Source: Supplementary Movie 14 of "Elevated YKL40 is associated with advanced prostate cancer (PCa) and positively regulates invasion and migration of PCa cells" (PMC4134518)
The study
The authors raise or lower YKL40, a secreted glycoprotein, in the human prostate cancer lines LNCaP and C4-2B, and test migration, invasion and growth in soft agar.

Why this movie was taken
It belongs to the invasion assays. C4-2B cells were grown to a confluent layer on Matrigel in a 96-well plate, scratched with a wound maker and covered with more Matrigel (1 mg/ml). Movies 13 and 14 are the YKL40 knockdown pair, scrambled control siRNA and YKL40 siRNA; from the order this one is probably the YKL40 siRNA well, but no label confirms it. Single panel, 10x, greyscale, no fluorescent marker described, IncuCyte imaging inside the incubator. The meaning of the light central band and the darker textured sides is not stated in the paper. Images every 2 h; the printed clock runs from day 0 0:00 to day 2 0:00 (48 h). A scale bar is at lower left, hard to read.

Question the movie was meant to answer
Do cells at the wound edges enter the Matrigel-filled gap over two days, and how far and how evenly?

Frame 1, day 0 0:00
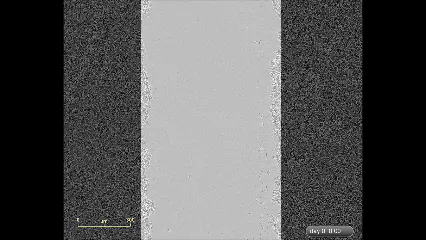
C4-2B cells, a bone-metastatic derivative of the LNCaP line, sit here as a confluent epithelial sheet whose two free margins face a gap filled with Matrigel, a basement-membrane gel rich in laminin and collagen IV. Scratching takes away the neighbours of the edge cells, which normally favours protrusion into the free space. The overlay makes this harder than plain wound closure, because cells must grip the matrix through integrins and either squeeze through it or cut it with proteases. The experiment asks whether that invasion depends on YKL40, a secreted glycoprotein that cells could supply to themselves and their neighbours; this is probably the knockdown well, though unlabelled.

At time zero the gap is essentially cell-free: its centre is smooth, while dense cell texture fills both flanks. The real margins are ragged, with shallow bulges of cells already lying inside the ruler-straight borders, which are therefore probably an analysis overlay marking the wound. These bulges are the starting outline left by the scratch, not invasion, and later advance must be measured from them. Sparse specks near one margin may be debris or dislodged cells. At this resolution I cannot make out individual protrusions, and one frame says nothing about motility or division.

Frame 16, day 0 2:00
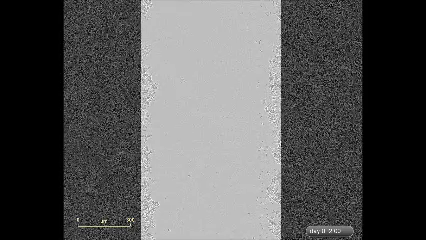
Edge cells on both sides have begun pushing into the gap, unevenly. The existing bulges extend by very roughly one cell width, most clearly midway along each margin and at the lower ends, while the stretches between them hardly move and the centre stays empty. The two margins advance toward each other while the ruler-straight borders and several isolated specks stay put, so this is not stage drift. It also supports reading the borders as a fixed overlay of the original wound, and those specks as debris.

Two hours is short compared with a cell cycle, so division probably contributes little. More likely, cells freed from their neighbours are spreading and extending actin-driven protrusions along the Matrigel beneath them, still joined to the sheet. Rebound of edge cells squeezed by the scratch could look the same, so this is not yet proof of sustained or protease-dependent invasion, nor evidence about YKL40.

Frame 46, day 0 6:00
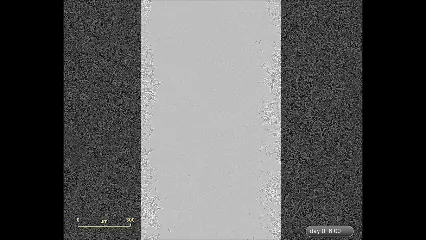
Edge cells on both margins keep moving into the gap as loosely knit groups, and continued advance over four more hours makes simple elastic rebound from the scratch a weaker explanation, because recoil should fade within minutes to a few hours. On the margin with the broad middle bulge, the gain is patchy: the middle bulge, already formed at 2 h, adds only a fraction of a cell width, while a narrow finger above it has held its reach and filled in behind. The opposite margin gains at least as much on average, about one cell width, because its bulges and the stretches between them move together and its lower bulge extends farthest. Recessed stretches on both sides still lie close to the original border.

This unevenness suggests that a few cells find traction in the Matrigel first and neighbours follow, probably through integrin grip and retained cell-cell contacts, though local differences in scratch damage or gel thickness could do the same. The leading bulge has reached nearby specks, while those farther into the gap stay put, as expected of debris. No cells cross the empty centre, so the advance remains shallow and collective; whether proteases or YKL40 limit it cannot be read here.

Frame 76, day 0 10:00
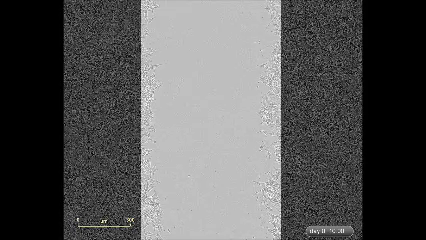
Invasion continues at only a slightly lower pace than over the previous four hours, but by filling in rather than by new leaders: the foremost cells mostly hold their ground while the stretches behind and between them move up. On the margin with the broad middle bulge, the upper and lower bulges add up to about one cell width while the middle bulge barely moves, and cells begin to bridge some recesses, though deep notches remain. On the opposite margin the clearest gains are local, as thin projections lengthen near the top of the gap and above the midpoint.

This pattern suggests that leading cells meet resistance in the gel while others probe or fill in beside them. Reduced protrusion, weak integrin traction or slow matrix cutting could each hold the leaders back, and the movie cannot separate them. A small cluster below the middle bulge stays near its earlier position rather than breaking away, so I see no clear single-cell dispersal. The centre is still empty. The shallow advance is not by itself a sign of knockdown: the partner well of this pair, probably the scrambled control, also narrows only slightly over these hours.

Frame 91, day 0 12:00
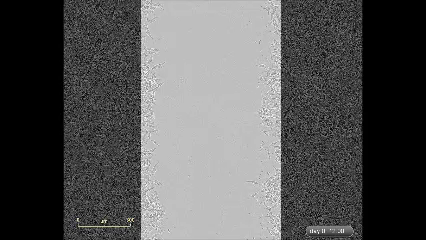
The cells take one of their larger steps since the first hours, partly through slender leaders and partly through broad advance. The longest single gain is at the lower bulge on the margin that carries the broad middle bulge: its tip has lengthened into a thin strand reaching roughly two cell widths farther, with a second, shorter projection below it. The opposite margin advances at least as much on average, because several slender processes now lean into the gap along its upper third and the recesses between them move up.

Behind the leaders, cells are filling the recess between the upper and middle bulges, making that front more continuous, while the middle bulge itself advances only slightly. The strand and processes probably belong to elongated cells pulling on Matrigel through integrins, perhaps along paths of weaker gel; local proteolysis could also help. Followers may be migrating in or spreading, and by 12 h some division could contribute. The strand appears connected to its bulge, so this still looks collective, and the centre remains empty.

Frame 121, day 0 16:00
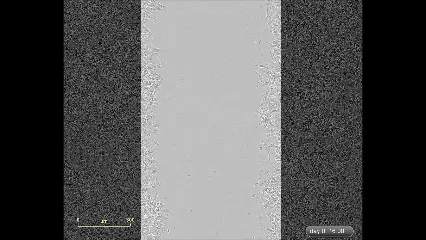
The front is now consolidating more than advancing: the thin strand on the lower bulge has withdrawn, and cells are filling in along the opposite margin. The strand that stood out at 12 h was already gone two hours later, leaving only the shorter projection below it, so it was more likely an exploratory protrusion that failed to hold than a lasting leader. Weak or lost integrin adhesion, or gel too dense to pass, would let actomyosin tension pull such an extension back; the cell moving out of focus is another possibility.

On the opposite margin, cells thicken the stretches above the midpoint and, less, those between the middle and lower bulges, making that edge more even, though gaps remain behind its outer cells. Upper projections on the margin with the broad middle bulge lengthen slightly, but that bulge hardly moves. Followers migrating in, spreading or dividing could all supply the filling. The centre remains empty, so net invasion is still shallow.

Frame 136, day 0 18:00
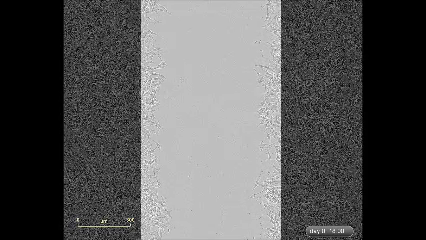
The front is advancing again, so the consolidation at 16 h was a lull rather than the end of invasion. The clearest gains are now on the margin opposite the broad middle bulge: cells at its upper projections and lower bulge extend by roughly one cell width, from stretches that had been filling in. This fits followers closing ranks behind leaders that then push forward again, although new traction or local softening of the gel would look similar.

On the other margin, the lower bulge, where a strand withdrew earlier, sends out slender extensions again, but they gain only slightly. Renewed probing there suggests that the withdrawal did not leave these cells unable to protrude. The middle bulge and the small cluster below it hold their places, so protrusion is not the same everywhere along the edge. Most of the leading cells still appear close to the sheet, and the centre remains empty. Division may supply followers by now, but I cannot identify any.

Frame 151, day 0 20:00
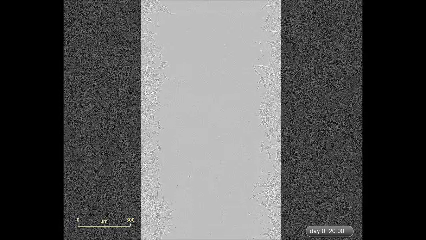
The cells keep advancing at about the pace of the previous two hours, and again mostly on the margin opposite the broad middle bulge. There the topmost projection sends its tip about one cell width farther, and the lower bulge and the stretch above the midpoint creep forward, so followers and leaders are moving together rather than taking turns. Cells migrating in, spreading or dividing could all supply the followers.

On the margin with the broad middle bulge, the forked upper projection keeps almost the same reach, so unlike the strand lost after 12 h it has not been pulled back. That suggests, without proving, that it has a firmer integrin grip on the Matrigel. Cells fill slightly more of the recess between it and the middle bulge, whose front stays put. The lower bulge's slender extensions rearrange with no clear gain, and its short lower projection, present since 12 h, holds its reach. The two margins therefore differ, and local gel resistance or damage from the scratch could explain that as well as differences between cells. The centre remains empty, and I see no cells clearly dispersing into it.

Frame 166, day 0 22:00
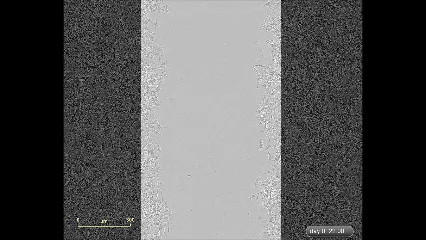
The sheet is mostly filling in behind its leading cells, and one leader loses ground. On the margin opposite the broad middle bulge, the thin tip that the topmost projection had sent out by 20 h draws back by about a cell width, while cells fill in between the separate tips of the upper projections, making that stretch of front more continuous without carrying it much farther. Followers moving in or spreading probably account for this; division is possible but not resolved.

On the other margin, the forked upper projection keeps its tip in the same place, strengthening the idea of a stable grip on the Matrigel, although a persistent tip could also belong to a cell blocked by the gel. Its outline changes contrast, which may only mean a shift in focus or cell height. Below it, the broad middle bulge gains a fraction of a cell width at most. The lower bulges barely change, and the small cluster still does not disperse. Nearly a day in, invasion remains shallow, uneven and collective, with the centre empty.

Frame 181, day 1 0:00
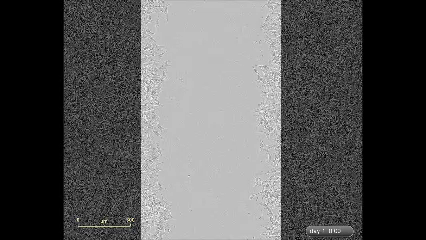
At the halfway point of the movie the advance has slowed: most leading cells hold their reach while the front behind them becomes more continuous. The clearest change is on the margin opposite the broad middle bulge, where the topmost projection broadens as followers fill in, and a thin process at its end now runs along the margin rather than deeper into the gap. A thin extension midway down lengthens slightly, while the lower bulge barely moves.

On the margin with the broad middle bulge, the forked upper projection keeps its tip but looks more filled in behind, and the middle bulge gains only a fraction of a cell width. Below it, cells now appear to bridge part of the space between the small cluster and the sheet. If so, the cluster is being rejoined by followers rather than dispersing, as expected if cell-cell contacts still hold, though a focus change could exaggerate the link. Cells clearly keep reshaping, so loss of viability is an unlikely cause of the slow pace; limited traction or gel resistance remains more plausible. The wide centre is still empty.

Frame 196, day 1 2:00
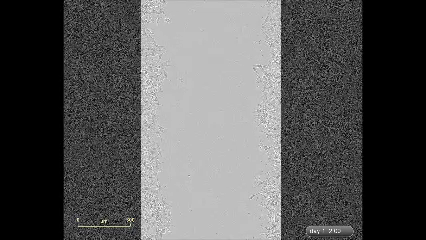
The invading front is essentially at a standstill: net advance is no larger than frame-to-frame variation, as in the previous two hours. On the margin with the broad middle bulge, the forked upper projection and the short tip of the lower bulge both keep their reach, and on the opposite margin the lower bulge ends where it did before.

One leading cell does change. On the margin opposite the broad middle bulge, the thin process that ran from the end of the topmost projection at 24 h is gone, and a round, bright body sits at the same place. The cell has probably drawn in its process and rounded up, for mitosis, through lost grip or in death; a loose body settling there would look similar. Elsewhere, tips that neither extend nor withdraw suggest a balance between protrusion and resistance from the gel, or limited matrix cutting. The fine cell texture changes across both edges, but a small focus shift could explain that, so I do not count it as filling or division. The small cluster stays beside the sheet, its bridge unresolved, and the centre is still empty.

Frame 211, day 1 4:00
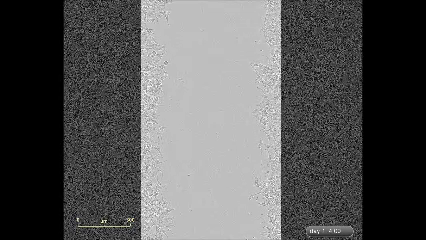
The front stirs again after the standstill, but only slightly: the forked upper projection and the broad middle bulge below it each reach a fraction of a cell width farther, while the lower bulge's thin tip holds. These gains are close to the variation between frames, so they need confirmation.

The clearer events are on the opposite margin. The round, bright body seen near the top at 26 h has given way to spread texture with a thin process at the same place, so that cell probably rounded only briefly. Farther down, at the tip of another upper projection where a thin extension had been, a compact, round, high-contrast body now sits at almost the same reach. A leading cell has probably drawn in its protrusion and rounded up, either to enter mitosis or because it is dying or losing its grip. If it divides, two spreading daughters should replace it within a frame or two; a dying cell would stay compact or fragment. Debris settling there would look similar. Its neighbours keep their positions, so the loss of one protrusion does not pull back the local front. The centre remains empty.

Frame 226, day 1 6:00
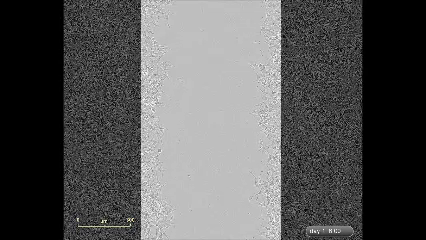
The cell that rounded up at the front has probably spread again, which favours mitosis or a brief loss of grip over death. On the margin opposite the broad middle bulge, the compact body is gone, and in its place a flattened projection tapers to a fine tip about one cell width farther into the gap. A dying cell would more likely have stayed compact or fragmented. I cannot resolve two daughters, so division is unproven, and a loose body drifting off a living neighbour would look similar. The projection just above sharpens and gains a fraction of a cell width. Farther down the same margin a similar compact body appears, perhaps another cell rounding.

Across the gap, the lower bulge puts out a thin, straight strand from its upper flank, two to three cell widths long and reaching about one cell width beyond the earlier edge, so its cells are probing the gel again. The short projection below it, now ending in a small ring-like shape, holds its reach. The forked projection and middle bulge essentially hold, so the slight gains there at 28 h have neither grown nor clearly reversed. Invasion remains local and shallow, with the centre empty.

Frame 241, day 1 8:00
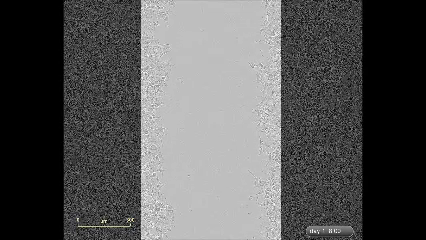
The lower bulge on the margin with the broad middle bulge is still probing the gel: the thin, straight strand it sent out at 30 h has lengthened by a fraction of a cell width, into space with no cells ahead. A straight, stretched process suggests a tip gripping the Matrigel under tension, though the 12 h strand also looked promising before it was lost. Just below, the short projection keeps the reach it has had since 12 h; its end, ring-like for several hours, now looks separated from the bulge. The link has probably thinned beyond what the image resolves, although a cell losing contact with the sheet would look the same.

Above, the forked projection and middle bulge hold, and the small cluster draws out parallel to the margin without leaving it. On the opposite margin, the compact body seen at 30 h is gone, consistent with brief rounding and respreading, but no daughters are resolved. The projection that respread there does not extend its gain. Local shape changes continue with little net advance, and the centre stays empty.

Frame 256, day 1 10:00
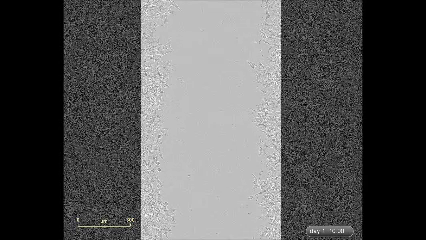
Protrusions are turning over again: the lower bulge on the margin with the broad middle bulge has lost most of the long strand that stretched out by 32 h, leaving a shorter, frayed stub. This repeats the withdrawal after 12 h and weakens my reading of a firmly gripping tip. Actomyosin tension probably overcame weak integrin adhesion, although a tip leaving focus would look similar. The ring-ended projection just below keeps the same reach and is again joined to the bulge by a thin link, so it looks like a held process of an attached cell rather than a cell breaking away.

On the opposite margin, a thin extension below the midpoint also draws back, and one or two compact, high-contrast bodies now sit near its base. These may be edge cells rounding, for division or through lost grip. The topmost projection there lengthens by one to two cell widths as thin, straight processes.

The forked projection and middle bulge hold while these other extensions come and go, suggesting that cells still protrude but seldom convert this into lasting advance. The centre remains empty.

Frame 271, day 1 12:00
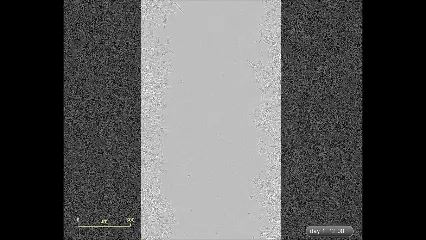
Edge cells on the margin opposite the broad middle bulge send out the most striking protrusion for several frames: the topmost projection, already lengthening at 34 h, now ends in long, nearly straight processes reaching about one more cell width into the gap. Such straightness suggests processes stretched between a gripping tip and the sheet, but earlier strands were withdrawn, so lasting advance is unproven. The high-contrast bodies lower on this margin are no longer distinct, consistent with respreading, though no daughters are resolved.

Across the gap, the strand on the upper flank of the lower bulge is gone. The ring-ended projection below it still keeps the reach it has held since 12 h. Mitotic rounding usually lasts about an hour, so division does not explain so steady an end; a cell body or swollen tip held in place fits better, through stable adhesion or because the gel blocks it. The small cluster looks more closely joined to the sheet, probably through follower cells. The forked projection and middle bulge hold, and the centre remains empty.

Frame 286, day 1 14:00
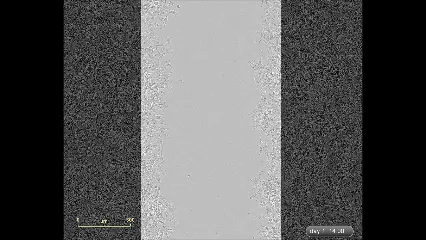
The longest leading protrusions have failed again: on the margin opposite the broad middle bulge, the straight processes that reached out at 36 h are gone, and a small compact, high-contrast body sits near where they ended. The leading cell has probably drawn in its processes and rounded up, through lost integrin grip, for mitosis or in death. This third loss of a long strand suggests that straightness is a poor sign of lasting traction here, although focus loss or debris could mimic it.

Across the gap, the broad middle bulge, nearly static for many hours, now sends a short pointed projection about one cell width forward, so its cells can still protrude. The forked projection above keeps its reach. The short projection below the lower bulge's former strand is also still there at unchanged reach, its end less ring-like than before. Short, broad-based extensions therefore outlast the long, thin ones. The cells still exchange protrusions more than they gain ground, and the centre remains essentially empty.

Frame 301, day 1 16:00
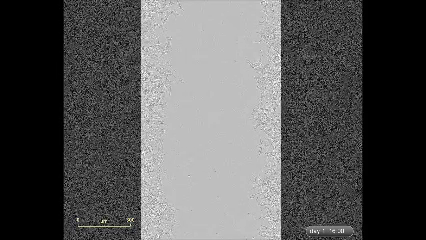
The cells are respreading and probing again, still with little net gain. On the margin opposite the broad middle bulge, the compact body at the topmost projection is gone and flattened cell texture with a short tip reaches about as far, so that leading cell has probably respread. This favours temporary loss of grip or mitosis over death, although I resolve no daughters and a loose body could have drifted off.

Across the gap, the forked projection's tip sharpens and gains at most a fraction of a cell width. It and the short projection of the lower bulge are the longest-lived extensions, each present for a day or more. The middle bulge's pointed projection, new at 38 h, has become fainter and slightly shorter, so it was probably another probe rather than the start of an advance. The small cluster below looks less joined to the sheet, leaving its rejoining by followers doubtful. A new isolated speck deep in the gap has no visible path from either margin and is probably debris; otherwise the centre remains empty.

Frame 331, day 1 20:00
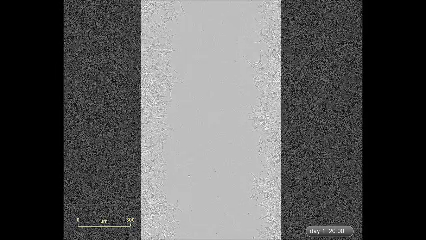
Both margins move forward together, the largest four-hour step of the second day, although no new long leader carries it. On the margin opposite the broad middle bulge, cells fill the recesses of the upper half and the front there advances by about one cell width. A thin process in the upper third straightens and extends toward a faint patch of debris that has lain there since the start. Broad filling by followers, through migration, spreading or division, probably does more here than single protrusions.

Across the gap, the broad middle bulge's leading edge regrows short, pointed extensions, at most about one cell width beyond its position at 40 h. A compact body at this edge at 42 h gives way to spread, spiky texture by 44 h, which suggests a leading cell rounding briefly or probing, though focus change could look similar. The upper flank of the lower bulge again holds out a thin, straight strand, much shorter than at 32 h, so probing has resumed at a site of earlier withdrawal. The forked projection keeps its reach and fills in slightly behind its tip. The small cluster remains beside the sheet, the isolated specks have not moved, and the centre stays empty.

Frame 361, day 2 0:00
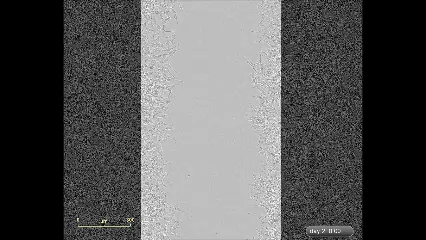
The cells end the two days still probing the gel, with modest lasting gains rather than wound closure. On the margin with the broad middle bulge, the forked projection lengthens by up to about one cell width by 46 h and broadly holds at 48 h, its arms now straighter. Straightness has predicted little here, but this projection's persistence since about 14 h favours a firmer integrin grip than the strands that withdrew. The lower bulge has lost its straight strand again, while its short projection keeps its old reach. Followers make the recess below the forked projection shallower, and the middle bulge gains only a fraction of a cell width.

On the opposite margin, edge cells in the upper third draw out thin, elongated processes, one reaching slightly farther, and fill the recess between the upper projections; the recessed stretch below the midpoint remains.

Overall, invasion is shallow, uneven and mostly collective: about 60% of the bordered width is still open, and part of the occupied zone was there from the start. The margin opposite the broad middle bulge has moved farther. Short-lived traction, slow matrix cutting or gel resistance could set this limit. A YKL40 contribution cannot be read from this well alone.

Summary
C4-2B cells invade here as a sheet: edge cells extend processes into the Matrigel, probably by actin-driven protrusion and integrin grip, and followers fill in behind. The starting bulges were left by the scratch. Both margins moved inward within 2 h, and continued gain through 16 h argues against recoil alone. About half of the narrowing occurred by 16 h. The front then kept moving at a slower, fairly steady pace, with a real lull only at about 22–26 h and its largest second-day step at 40–44 h. Long strands appeared and were lost after 12, 32, 36 and 44 h, while the forked projection (from about 14 h) and a short projection of the lower bulge (from about 12 h) lasted to the end. Leading cells sometimes appeared to round up and respread from 26 h. By 48 h more edge cells had drawn out thin processes. No clear single-cell dispersal occurred. Proteolysis, traction and division were not measured.

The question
Cells do enter the gap, but shallowly and unevenly. Between 0 and 48 h the open space shrinks by roughly a third, leaving about 60% of the bordered width empty. The margins do not contribute equally: the one opposite the broad middle bulge supplies about 60% of the advance, and about two-thirds of it after 16 h. Its mean gain is about 0.4 of the scale bar, against about 0.3 on the other margin (roughly 130 and 75–95 µm if the bar reads 300 µm, which is uncertain). It gains most near its upper end, and keeps a recess below its midpoint. The 0, 16 and 48 h frames show this best. In the partner movie of this pair, probably the scrambled control, the gap narrows by a similar amount (about 27–31%, against 31–33% here), so these two fields do not show slower invasion after knockdown. That comparison is weak: one field each, well identities inferred from the order, and borders drawn differently. It neither supports nor excludes a YKL40 effect.

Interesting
First, the forked projection and the short lower-bulge projection persist for more than a day while longer, straighter strands withdraw. The forked one lengthens, the other stays fixed. They may have firmer adhesion, lie in softer or pre-cut gel, or, for the fixed one, be blocked. I am fairly sure of the persistence, unsure of the cause. Paxillin imaging, integrin-blocking antibody and fluorogenic collagen IV with a protease inhibitor would separate these.

Second, round bodies replace leading processes and then give way to spread cells (26–28 h, 28–30 h and 38–40 h). This could be mitosis or temporary loss of grip; confidence is low, since debris or focus could mimic it. H2B-fluorescent nuclei, a caspase reporter and images every 10 min would decide.

Third, edge cells look thinner and more elongated by 48 h. They may be aligning under tension or changing state; cAMP elevation rapidly gives LNCaP cells a neuroendocrine-like shape through PKA and loss of RhoA signalling (PMC3510439). Long, straight processes also appear in the partner well by 32–36 h, so they are not special to this one. The shape change is moderately sure, its meaning a guess. E-cadherin, vimentin and neuron-specific enolase staining in both wells would test it.

